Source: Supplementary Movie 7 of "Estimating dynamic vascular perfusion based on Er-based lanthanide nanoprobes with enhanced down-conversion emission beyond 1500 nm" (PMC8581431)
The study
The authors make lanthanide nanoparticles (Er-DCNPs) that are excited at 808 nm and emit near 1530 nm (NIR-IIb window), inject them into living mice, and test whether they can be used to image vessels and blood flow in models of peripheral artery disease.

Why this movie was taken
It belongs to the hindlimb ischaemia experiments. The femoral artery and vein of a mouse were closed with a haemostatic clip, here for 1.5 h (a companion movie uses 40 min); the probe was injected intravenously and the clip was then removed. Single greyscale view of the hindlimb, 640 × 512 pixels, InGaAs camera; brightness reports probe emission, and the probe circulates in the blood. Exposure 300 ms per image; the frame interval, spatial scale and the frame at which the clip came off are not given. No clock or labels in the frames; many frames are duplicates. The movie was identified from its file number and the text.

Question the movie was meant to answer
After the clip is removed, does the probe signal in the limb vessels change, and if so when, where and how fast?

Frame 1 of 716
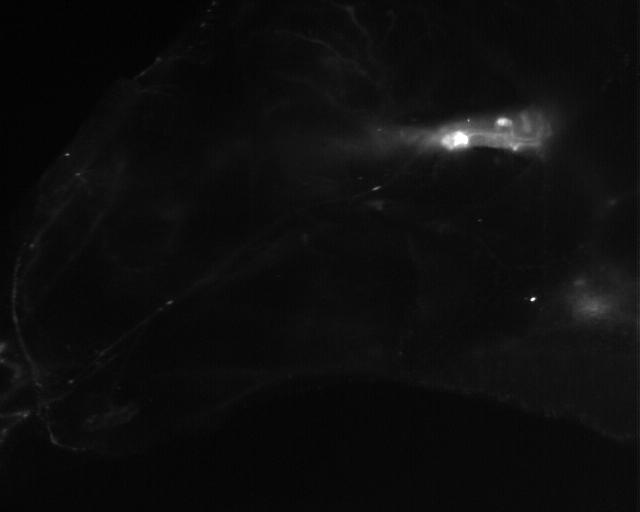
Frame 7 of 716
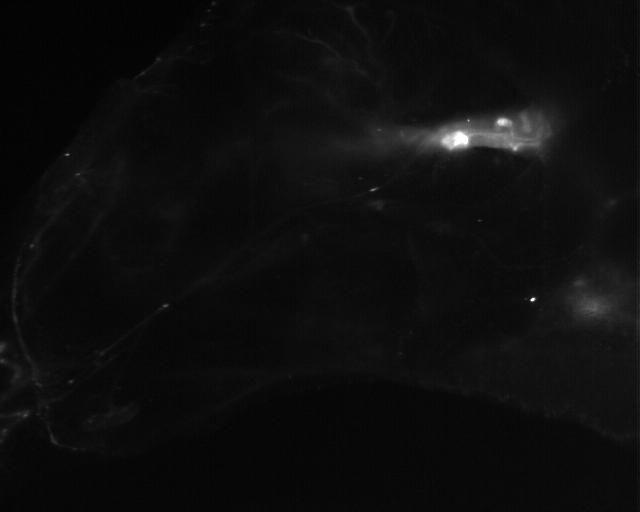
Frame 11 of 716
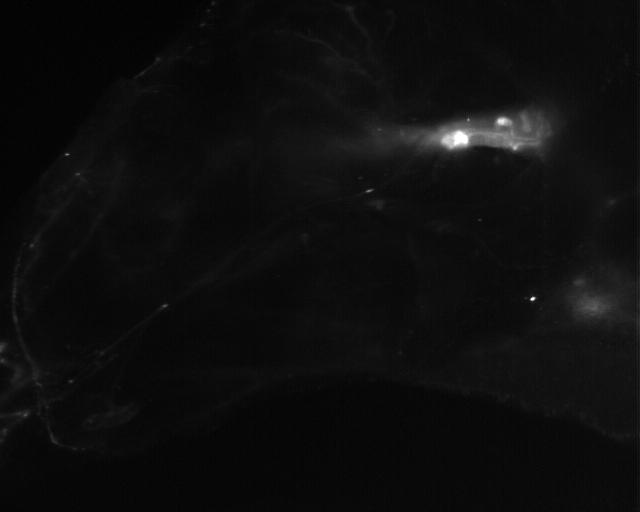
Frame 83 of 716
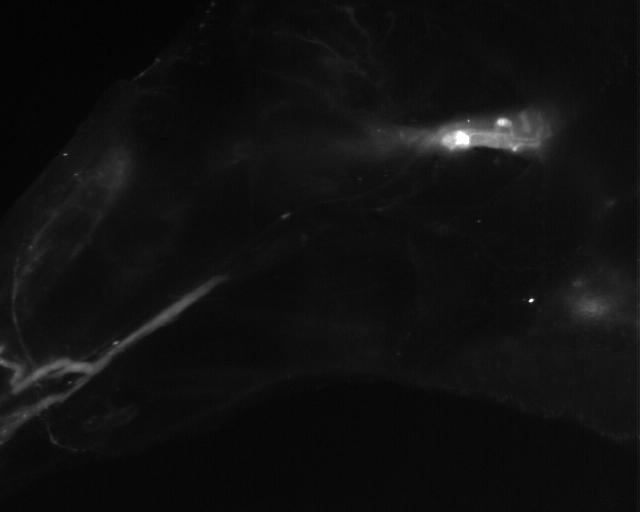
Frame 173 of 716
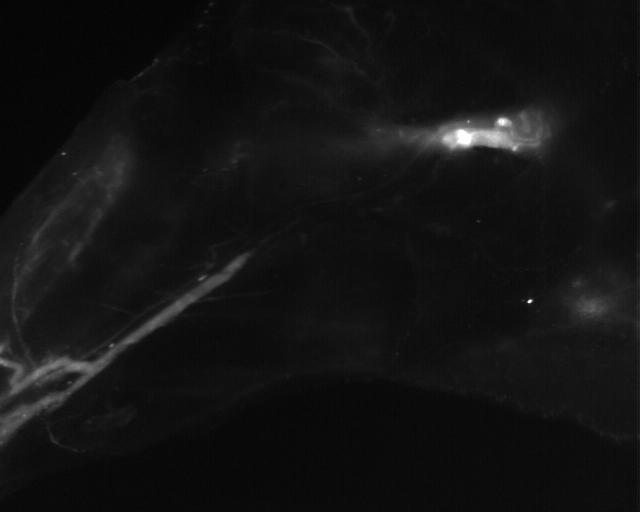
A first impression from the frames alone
Arterial beads slow almost to a stop while the vein fills fastest. Seen: the bead nearer the clip covers much ground before frame 41, then slows steeply between about 41 and 83. The halfway bead stalls by about frame 62. In those same frames the venous column makes its fastest advance from the ankle junction. The bead runs fast again only around 173-184, when the venous front is creeping. If this artery fed that vein in series, both should speed up together, as they do later from about 310. Inference: another route, such as a deep or anterior tibial collateral, supplied the first venous filling. By raising pressure in the foot, it may have opposed flow down the saphenous artery, so two inflows competed and dominance later passed to the reopened femoral route. Alternatives are wall contact slowing both beads, or the swelling vein squeezing its paired artery.

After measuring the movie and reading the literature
Leg vein filled while its artery almost stopped
In one mouse leg clipped for 1.5 h, bright specks in the thin artery slowed almost to a stop just as glowing blood rushed up the vein beside it, so that first blood probably reached the foot by another route; whether the two inflows opposed each other was not shown.

After a limb is clipped and released, blood should go down the artery, through the foot and back up the vein. If one artery supplied it all, artery and vein should speed up together. In this single event (one limb, one movie) they did not. The decisive tests, collateral ligation and a direct plasma-velocity measurement, cannot be run here, and no second movie is suitable.

What is seen. Both beads slowed: the upper from 3.05 px/frame (frames 31-41) to 0.23 (61-71), the halfway one from 1.56 to 0.14. The venous front made its fastest run at about 55-61. Drift was under 1 px. The first description needs correcting: the upper bead sped up again at 81-91 and 141-171, and the halfway bead's last stop is a sticking site where the upper bead later lodged. Two faint upstream streaks share the upper bead's speed changes (trimmed correlations 0.85 and 0.91; untrimmed 0.76 and 0.50, the second not significant alone). Blood flow, not one bead, probably slowed.

Another supply is the best reading of the venous wave, about 80%. Artery contrast stayed near 2 units to frame 195 and reached 7 by 235, while the vein had gained about 50-70 units by 101. The volume swept in the vein exceeded the artery's by 26-114 times, or 4-13 under harsh allowances. Anterior muscle brightened with the vein, and the foot showed no depletion of stored label. A second venous rise at 313-345 followed label arriving in the artery. The route itself is not seen; collateral routes are known anatomy.

That this inflow opposed saphenous flow is not shown. Bead speed and venous gain are anticorrelated in the chosen episode (r=-0.82), but only -0.17 in frames 81-199, which is chance level. The beads were slow again at 93-133 when venous gain was low, and the pulse at 83-87 came with strong muscle filling. Half-times (45 against 45-53) cannot order cause and effect. An upstream change near the clip is at least as likely, though no spasm was seen.

The paper plots the front's slowing and its widths, calls the wide vessel an artery and explains the slowing by diameter. It mentions no beads or second supply. The nearest paper opened measured fronts in the same model and speaks of occluded veins. What remains new is the artery-vein mismatch in one animal. Tying the collateral with saphenous Doppler would test both claims.

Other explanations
1. Opposing inflows (first reader): fits frames 45-80; held-out frames 81-199 do not confirm. About 25%.
2. Upstream change (spasm, partial block near the clip, pressure) lowers saphenous flow while the other inflow rises independently: fits repeated cycles (slow 55-79 and 93-133; fast 13-21, 31-43, 83-87, 139-197). About 50%, by elimination; no spasm was seen.
3. Wall contact or sticking: true of B's final stop, where A also lodged. Unlikely for A, as two upstream streaks slow too. About 5%.
4. Swollen vein squeezes the artery: A slows at x about 288-312, before the front is there; a squeeze nearer the ankle remains possible. About 10%.
5. Series supply with delay, compliance or pooled label explains the first wave: against it, dim arterial plasma, the volume mismatch and no distal depletion; overlying labelled vessels could hide depletion, and widths are blur-limited. About 10% (this and small residual supply make up most of the 20% against separate supply). Series supply does fit the second wave.
6. Frame timing, splice or drift: cannot slow beads and speed the front in the same frames; drift <=0.9 px. About 1%.
Rivals 1-4 explain the slowing; 5 concerns the source of the venous blood.

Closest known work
NEAREST: PMC7303218 (opened): LZ-1105 dye, same clip design; front speed at three sites after 1-12 h clipping, described as along 'occluded veins'. Same: slow front after clip release. Left as new: particle speeds in the paired artery fall while the front is fastest, and label reaches the vein before that artery. The passages read do not report these; its movies and supplement were not seen.
PMC3875518 (opened): three collateral routes in the mouse thigh; makes another supply expected, no dynamics.
PMC6118158 (opened): some saphenous collateral segments reverse flow after femoral ligation; not clip release, no venous filling.
PMC3444941 (opened): model of competitive flow slowing or reversing coronary graft flow; same proposed mechanism, other vessel, model only.
Search hits not opened: PMC6703558, PMC7067739.
The searches cover open-access titles and abstracts only and cannot prove absence.

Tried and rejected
Opposition tested by correlating A's speed with four inflow measures: negative in the chosen episode for vein and muscle, not significant in frames 81-199 for any, positive for the tributary. Earlier idea that A slows clearly before the inflow: withdrawn, since half-times are 45 against 45-53. A-B speed correlation is 0.59 over 9-61 but 0.25 (p=0.30) over 9-45, so it is not used as proof. Hip spot registration was unstable; phase correlation used. Penalised tracker failed on the second streak; local tracking used. Threshold front in the tributary failed. Negative B speeds at 201-211 are a tracker swap. Spot maxima in movies 5 and 6 reflect vessel motion and saturation, not beads. Volume ratio of about 80 replaced by a range, because widths and thresholds move it.

